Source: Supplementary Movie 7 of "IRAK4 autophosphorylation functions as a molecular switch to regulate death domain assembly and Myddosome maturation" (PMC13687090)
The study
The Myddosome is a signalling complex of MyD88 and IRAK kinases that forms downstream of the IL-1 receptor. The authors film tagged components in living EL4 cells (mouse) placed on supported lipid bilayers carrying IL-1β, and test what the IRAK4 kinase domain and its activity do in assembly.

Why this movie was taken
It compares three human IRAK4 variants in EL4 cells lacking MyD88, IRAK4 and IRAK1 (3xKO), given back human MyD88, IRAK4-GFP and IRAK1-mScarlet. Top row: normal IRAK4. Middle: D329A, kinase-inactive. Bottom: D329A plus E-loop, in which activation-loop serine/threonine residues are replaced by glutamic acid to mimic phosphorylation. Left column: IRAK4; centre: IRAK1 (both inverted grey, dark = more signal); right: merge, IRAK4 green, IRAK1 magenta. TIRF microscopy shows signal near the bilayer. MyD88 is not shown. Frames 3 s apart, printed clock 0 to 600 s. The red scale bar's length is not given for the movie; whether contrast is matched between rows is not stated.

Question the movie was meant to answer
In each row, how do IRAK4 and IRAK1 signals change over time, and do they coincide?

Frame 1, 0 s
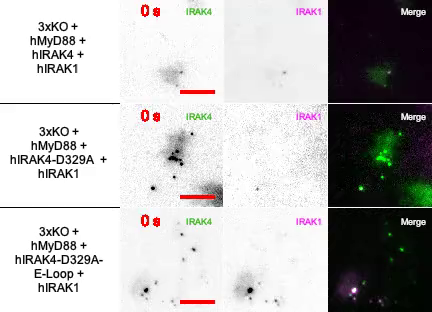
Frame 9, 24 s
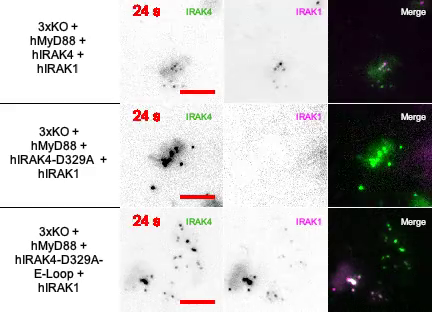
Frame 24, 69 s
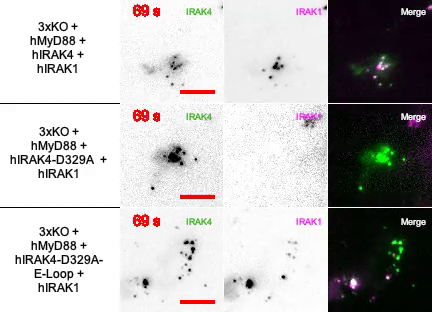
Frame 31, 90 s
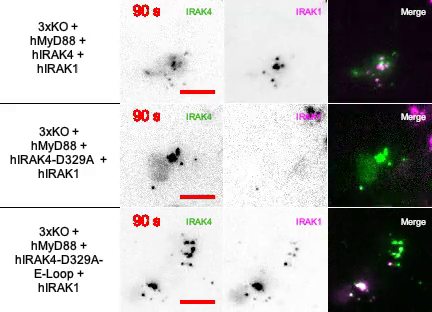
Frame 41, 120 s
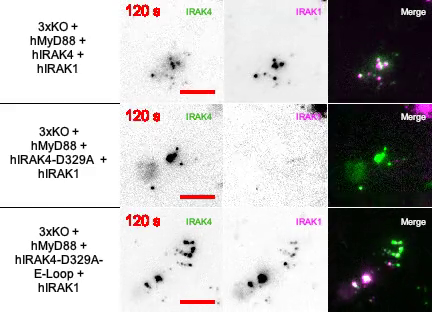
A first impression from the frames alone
Both catalytically dead IRAK4 variants give puncta that stand out more from their haze than normal IRAK4. Seen: normal IRAK4 puncta rise only modestly above the diffuse IRAK4, especially in the first two minutes. D329A forms dense, strong puncta and masses, and the second E-loop cell has strong puncta over almost no haze. E-loop differs from D329A in IRAK1 loading, so strong IRAK4 accumulation goes with lost catalysis rather than with failed loading. Inference: IRAK4 activity may limit how much IRAK4 an assembly holds, or promote its release. This would fit the report cited in the notes that blocking IRAK4 activity left macrophage Myddosomes more stable in pull-downs. A higher free pool in the normal cell could give the same appearance.

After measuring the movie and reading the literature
Dark inactive-IRAK4 spots probably reflect cell choice
In this movie spots of inactive IRAK4 look stronger than spots of normal IRAK4, but only one of two inactive forms is clearly different, and fully active IRAK4 in the paper's other movies stands out just as strongly, so the pictures do not show that IRAK4 activity limits its own build-up.

The decisive test, IRAK4 copies per spot in expression-matched cells, cannot be made from this movie. What follows rests on one normal cell, one D329A region and two E-loop cells in one field.

The first reader saw IRAK4 spots rising little above a haze in the normal cell but standing out in both dead variants, and inferred that IRAK4 activity may limit its own build-up. The appearance is there by eye. Dividing each spot's excess by the surrounding haze cancels linear display gain. Normal IRAK4 gives about 4 to 8. Both E-loop cells give about 17 to 36, in every window and at two spot thresholds. D329A is clearly higher only in the first minute; later it is level or lower at one threshold and slightly higher at the other. Its black mass is partly clipping, with 60% of spots saturated in the first minute against 3% in the normal cell, so its largest assemblies are underestimated.

The other movies do not tie this to lost catalysis. In Movie 1 the order is reversed throughout: active IRAK4 13 to 18, kinase-less form 3 to 9. In Movie 2 active IRAK4 beside a truncated IRAK1 gives 23 or more, as high as E-loop, though its background is nearly clipped to white. Movie 5 is inconclusive: which of normal and kinase-dead K213A/K214A is higher depends on the threshold, and unsaturated spots favour the dead form in all four windows. That last result goes against my reading. These movies use mouse rather than human alleles (inference from labels).

The paper's many-cell data speak against a large effect. Kinase-dead IRAK4 associates with MyD88 as stably as normal IRAK4, and an inhibitor causes no significant change. Removing the kinase domain leaves IRAK4 spot size and lifetime alike. When a referee noticed a size difference in Movie 1, the authors traced it to the example cells. The same laboratory found MyD88 oligomers unchanged by inhibition. A macrophage pull-down study did report more stable complexes after inhibition.

Seen: E-loop spots stand out in two of two cells; D329A's difference is fragile; active IRAK4 elsewhere covers the same range. Inferred, at about 80%: the contrast reflects differing cells, with unequal free IRAK4 and stage of landing, and row-specific display. Methods describe sorting these lines only as positive for both colours, and the normal cell is filmed just after landing. A modest catalytic effect is not excluded. Main Figure 5, which shows this experiment, could not be displayed; only its caption was read.

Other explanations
1. IRAK4 catalysis limits IRAK4 content or drives release (about 8%). For: E-loop; D329A at threshold 40; Movie 5 unsaturated spots; IRAK4 inhibition stabilised macrophage pull-downs (PMC6166714). Against: Movie 1 reversed and Movie 2 active IRAK4 as high as E-loop; MyD88:IRAK4 lifetime and stable colocalisation alike for WT and K213A/K214A (p=0.699 for colocalisation), inhibitor p=0.229 with a lower mean (Supp Fig 4b,c,e); MyD88 oligomer size and lifetime unchanged by inhibitor (PMC8105725). None of these measured IRAK4 copies per spot in D329A or E-loop.
2. An E-loop-specific gain, through activation-loop glutamates or IRAK1 retention (about 6%). For: 2 of 2 E-loop cells high. Against: one field; an active-IRAK4 field in Movie 2 is as high; mouse E-loop had fewer IRAK1 puncta of 4 or more copies than WT (Supp Fig 6l), though that is IRAK1 rather than IRAK4.
3. Display alone (about 6%; contributes to 80% case). For: noise and clipping differ between rows. Against: the ratio cancels linear gain, and the E-loop excess survives removing saturated spots.

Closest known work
Nearest: PMC6166714 (opened at passages). IRAK4 inhibition or kinase-dead IRAK4 gave more stable Myddosomes in LPS-stimulated macrophage pull-downs. Same idea as the first reader's; differs in cell, receptor and assay, and finds more IRAK1 bound to MyD88 on inhibition.
PMC8105725 (opened at passages): same laboratory and cell type; inhibitor did not change MyD88-GFP oligomer size or lifetime; MyD88, IRAK4 and IRAK1 recover under 20% in 60 s after bleaching. Differs: size is of MyD88, and bleaching was on active IRAK4.
PMC13687090 (source, opened): kinase-deleted IRAK4 spots equal WT in size and lifetime; different allele.
Left as new: nothing established. IRAK4 copies per spot for D329A and E-loop is an unanswered question, not a finding.

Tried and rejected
Raw spot darkness: rejected, because rows differ in clipping and noise. Local-ring haze: rejected for conclusions, because it mixes in the second WT cell and in Movie 5 WT counts noise as spots (about 25 per frame); it does favour D329A over WT. 'Movie 5 is level': weakened to inconclusive, because the sign changes with threshold. 'D329A equals WT': weakened to not robust, for the same reason. Duplicate frames: none. Movie 1's kinase-deleted row and Movie 2's mutant-IRAK1 row, cut off in a check, were rerun in a check. Movie 6 shows static MyD88 and Movie 3 only kinase-deleted IRAK4 (viewed, not measured).

